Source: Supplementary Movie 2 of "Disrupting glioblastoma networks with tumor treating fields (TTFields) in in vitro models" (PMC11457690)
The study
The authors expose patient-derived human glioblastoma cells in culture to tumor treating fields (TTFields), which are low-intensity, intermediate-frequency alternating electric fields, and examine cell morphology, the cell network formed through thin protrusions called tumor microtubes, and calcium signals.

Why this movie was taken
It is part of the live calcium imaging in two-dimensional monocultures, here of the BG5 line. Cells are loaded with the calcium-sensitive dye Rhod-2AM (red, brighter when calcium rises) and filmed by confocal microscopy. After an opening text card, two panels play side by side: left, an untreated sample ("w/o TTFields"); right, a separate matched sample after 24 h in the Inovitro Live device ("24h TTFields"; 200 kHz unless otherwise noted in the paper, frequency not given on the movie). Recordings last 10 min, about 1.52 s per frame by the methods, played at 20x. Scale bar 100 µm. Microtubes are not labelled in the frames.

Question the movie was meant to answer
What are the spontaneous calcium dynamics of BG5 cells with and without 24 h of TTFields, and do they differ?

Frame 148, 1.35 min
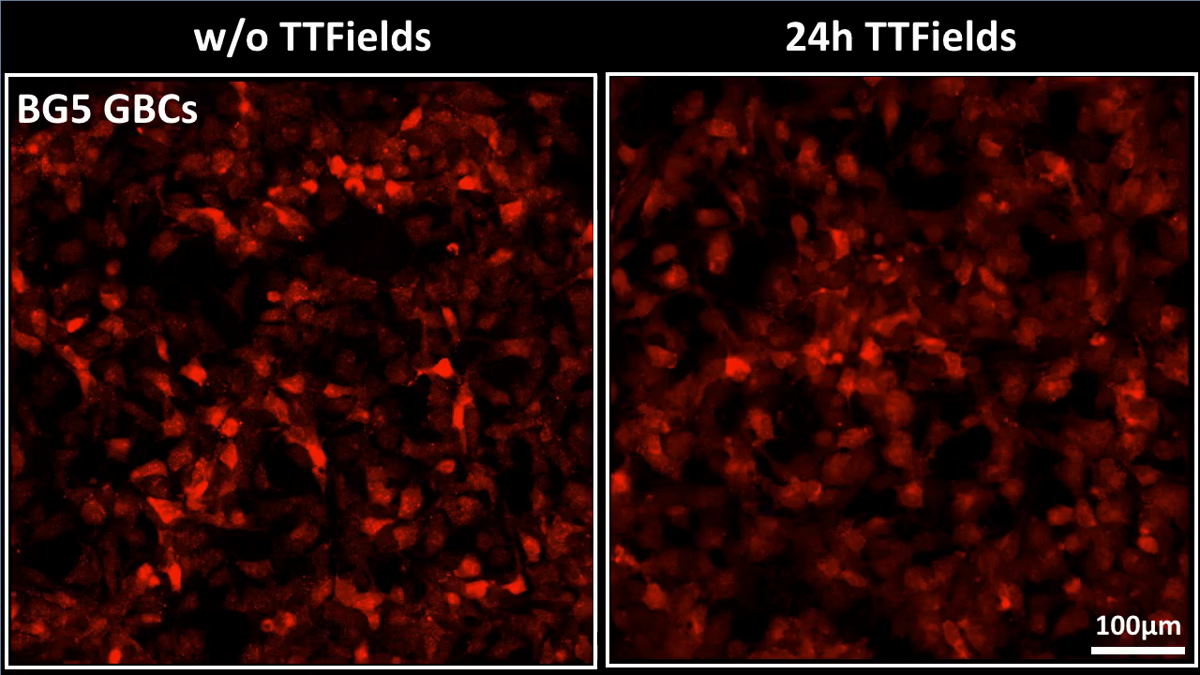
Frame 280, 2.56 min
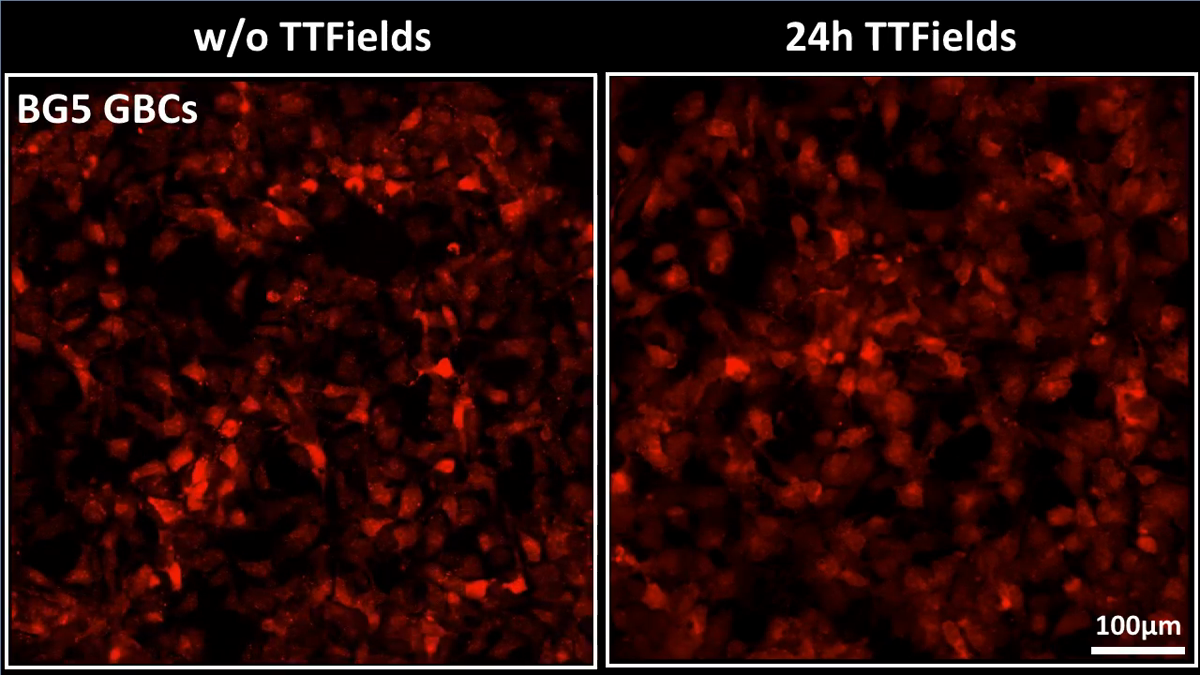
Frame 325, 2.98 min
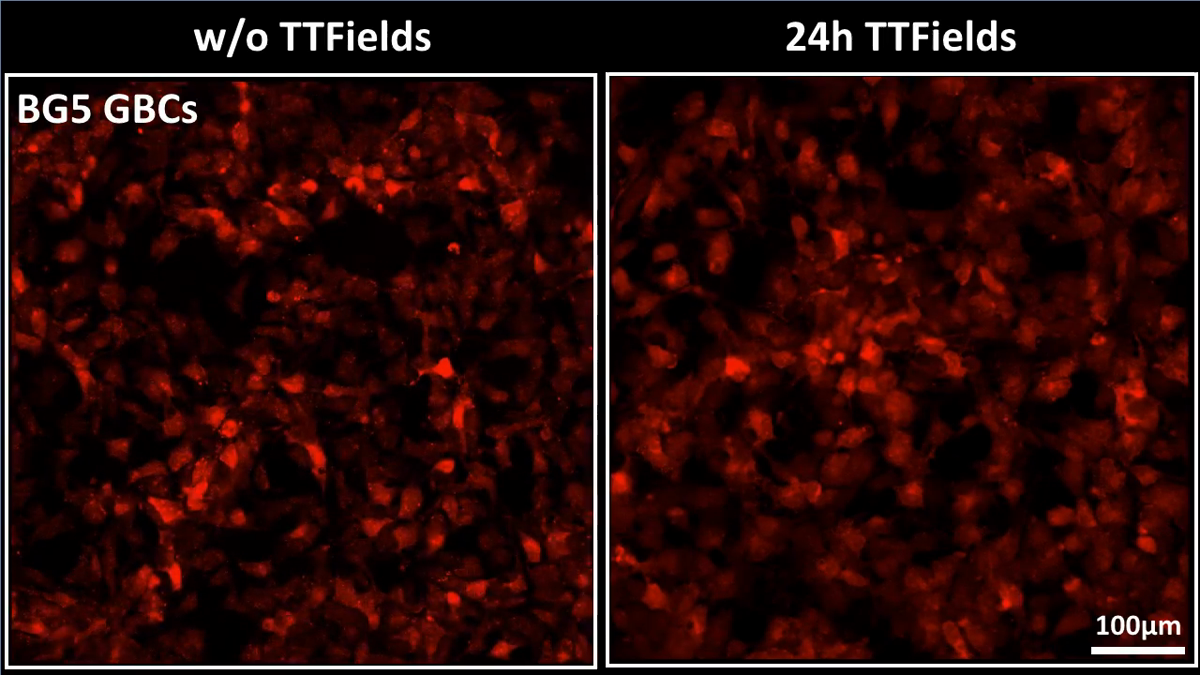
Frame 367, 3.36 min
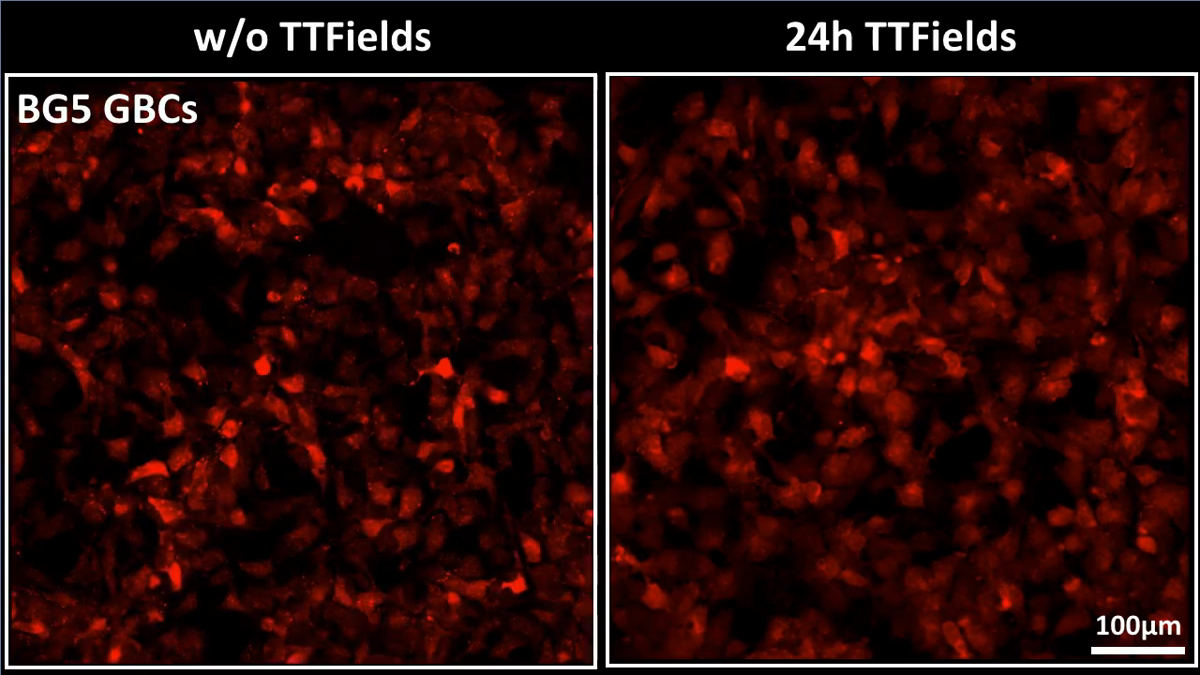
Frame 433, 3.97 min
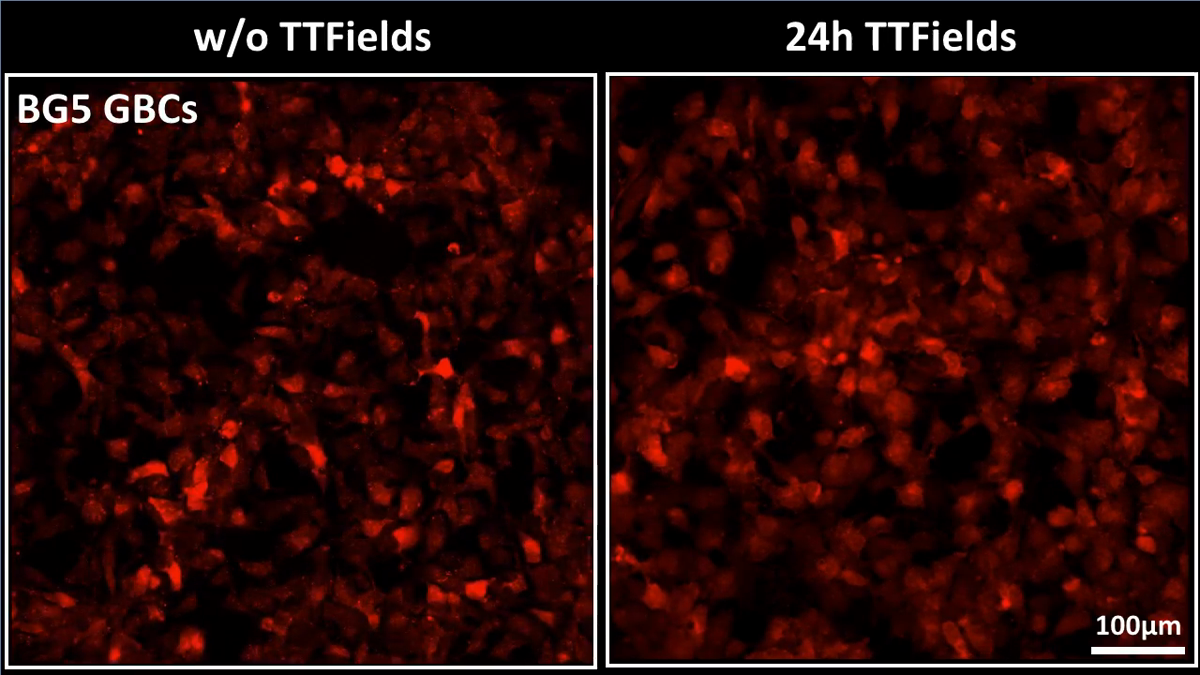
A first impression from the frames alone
Cells move from sustained high calcium with shallow ripples to slower separate spikes. The notes record 10 to 20 s shallow cycles early, then 30 to 40 s spikes with deeper troughs, and some steadily bright cells breaking into spikes. The whole panel also looks darker late. Falling IP3 drive or slower refilling is known to lower frequency and end plateaus. Bleaching alone dims a trace but would not lengthen intervals. It suggests the untreated culture starts in a stimulated state, perhaps from handling or ATP release (inference), so the initial contrast with the treated sheet may partly reflect that state.

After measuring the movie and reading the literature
Fast calcium ripples slow into separate spikes
In one film of untreated glioblastoma cells, 36 of 332 cells begin with fast shallow calcium ripples on a raised level and 35 of those 36 slow down, typically within about two minutes, to deeper and more separate spikes, which the paper already plots in a supplementary figure but does not discuss.

The cause of this change was not tested and cannot be from these files: there is one untreated BG5 film and no record of rest time or light dose.

What is seen: of 332 cells followed over the live part of the film, 36 begin with calcium cycles under 22 s apart, on a raised level. Their interval goes from 15.5 to 34.0 s, 35 of 36 lengthen, and troughs fall by a third while peaks barely change. Stricter detection gives 26 of 26 and 22 of 22, and merging neighbours that might be one cell gives 33 of 34. The switch comes at about two minutes. Both places named by the first reader hold examples, although one cluster cell does not slow.

The claim is too broad for the sheet. The 112 slower-starting cells lengthen only 1.19-fold and total peak counts are flat. Some fast cells also occur late, 7 to 12 against 26 to 35 early, but slowing outnumbers speeding 29 to 1 with the strict detector and 47 to 12 with the sensitive one. Bleaching or clipping imposed on stationary traces does not reproduce it. Part of the darkening is separate, as 16 cells without detected peaks also dim by about 14%.

It did not recur in two other movies: S24 control cells kept their interval and tumoroid cells sped up. The treated BG5 panel has too few firing cells.

The best reading is relaxation from a high-drive state, with falling IP3 or refilling stores. Such waveforms are known in stimulated Jurkat and HEK cells, but here it is inference. Most fast cells were already near their plateau at the first frame; eight of 36 jumped up just after it, against 1.7 expected, so scan onset is not excluded.

The first reader also proposed that this state inflates the contrast with the treated sheet. The contrast does shrink, from 37-fold to 7-fold per cell, but because treated firing rises, not because untreated firing fades; without the fast cells it is 29-fold to 6-fold. The fast state explains little of it.

The paper already prints this. Supplementary Fig. 4a shows the same cluster, with several traces turning from crowded ripples into spikes, and Fig. 4c shows it again. The text read does not comment. What is left is a count and its controls, and a caution that 33 of the 36 changing cells would pass the paper's periodic rule with my more sensitive detector.

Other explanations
1) Scan- or light-onset response, about 20%: FOR finished early, and 8/36 cells jump up just after the start. AGAINST no excess of rising cells across the sheet at frame 1 (53 v 44 +/- 6), and other controls under the same stated protocol (laser settings not given) do not slow. Not separable without a light-dose series.
2) Spontaneous chirp of BG5 oscillators, no trigger, about 12%: FOR subset-specific and not shared between neighbours (change times differ by 56 s for 28 near pairs, 41 s for far pairs). AGAINST directional, 29 v 1.
3) Temperature or medium settling, about 10%: FOR early and slow, and intervals of slow-starting cells also lengthen slightly (1.19, p=0.0003). AGAINST the size differs greatly between cells.
4) Bleaching, clipping, focus drift, aliasing, under 3%: tested and fails for the intervals; sampling was ~1.9 s against periods of 10-15 s. It may explain part of the darkening.

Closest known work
Nearest: PMC11457690 (source, opened): same cells, same traces plotted in Supp. Fig. 4a,c without comment. Left over: a count (36/332, 35/36 slowing) and the controls for bleaching, clipping and selection. PMC10641176 (opened, passages): Jurkat T cells, fast oscillations on a raised plateau when store-operated entry is low, and a modelled short fast spell just after agonist; differs in cell type and known stimulus. PMC12341962 (opened, passages): STIM1/2-knockout HEK293 after carbachol, fast oscillations on a raised baseline and change of shape within one series; there the later spikes are broad, and the cells are mutant and stimulated. PMC6213908 (opened, passages): review, glioblastoma oscillations with periods of tens of seconds induced by serum or bradykinin; no slowing found in the passages read. PMC1459146 and PMC4705955: abstracts in search only.

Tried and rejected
Clipped display hiding early spikes (clipping test 1.0). Bleaching creating longer intervals. Selection of fast cells. Double counting of one cell as several. Focus and drift. Spatial spread of change time: none seen, only 28 near pairs. Sheet-wide upstroke at scan start: 56 first-frame 'starts' in a check were an edge effect of the counter and vanished in a check. One step in a check crashed on array length and was rerun in a check. Searches for light-evoked slowing returned nothing relevant.

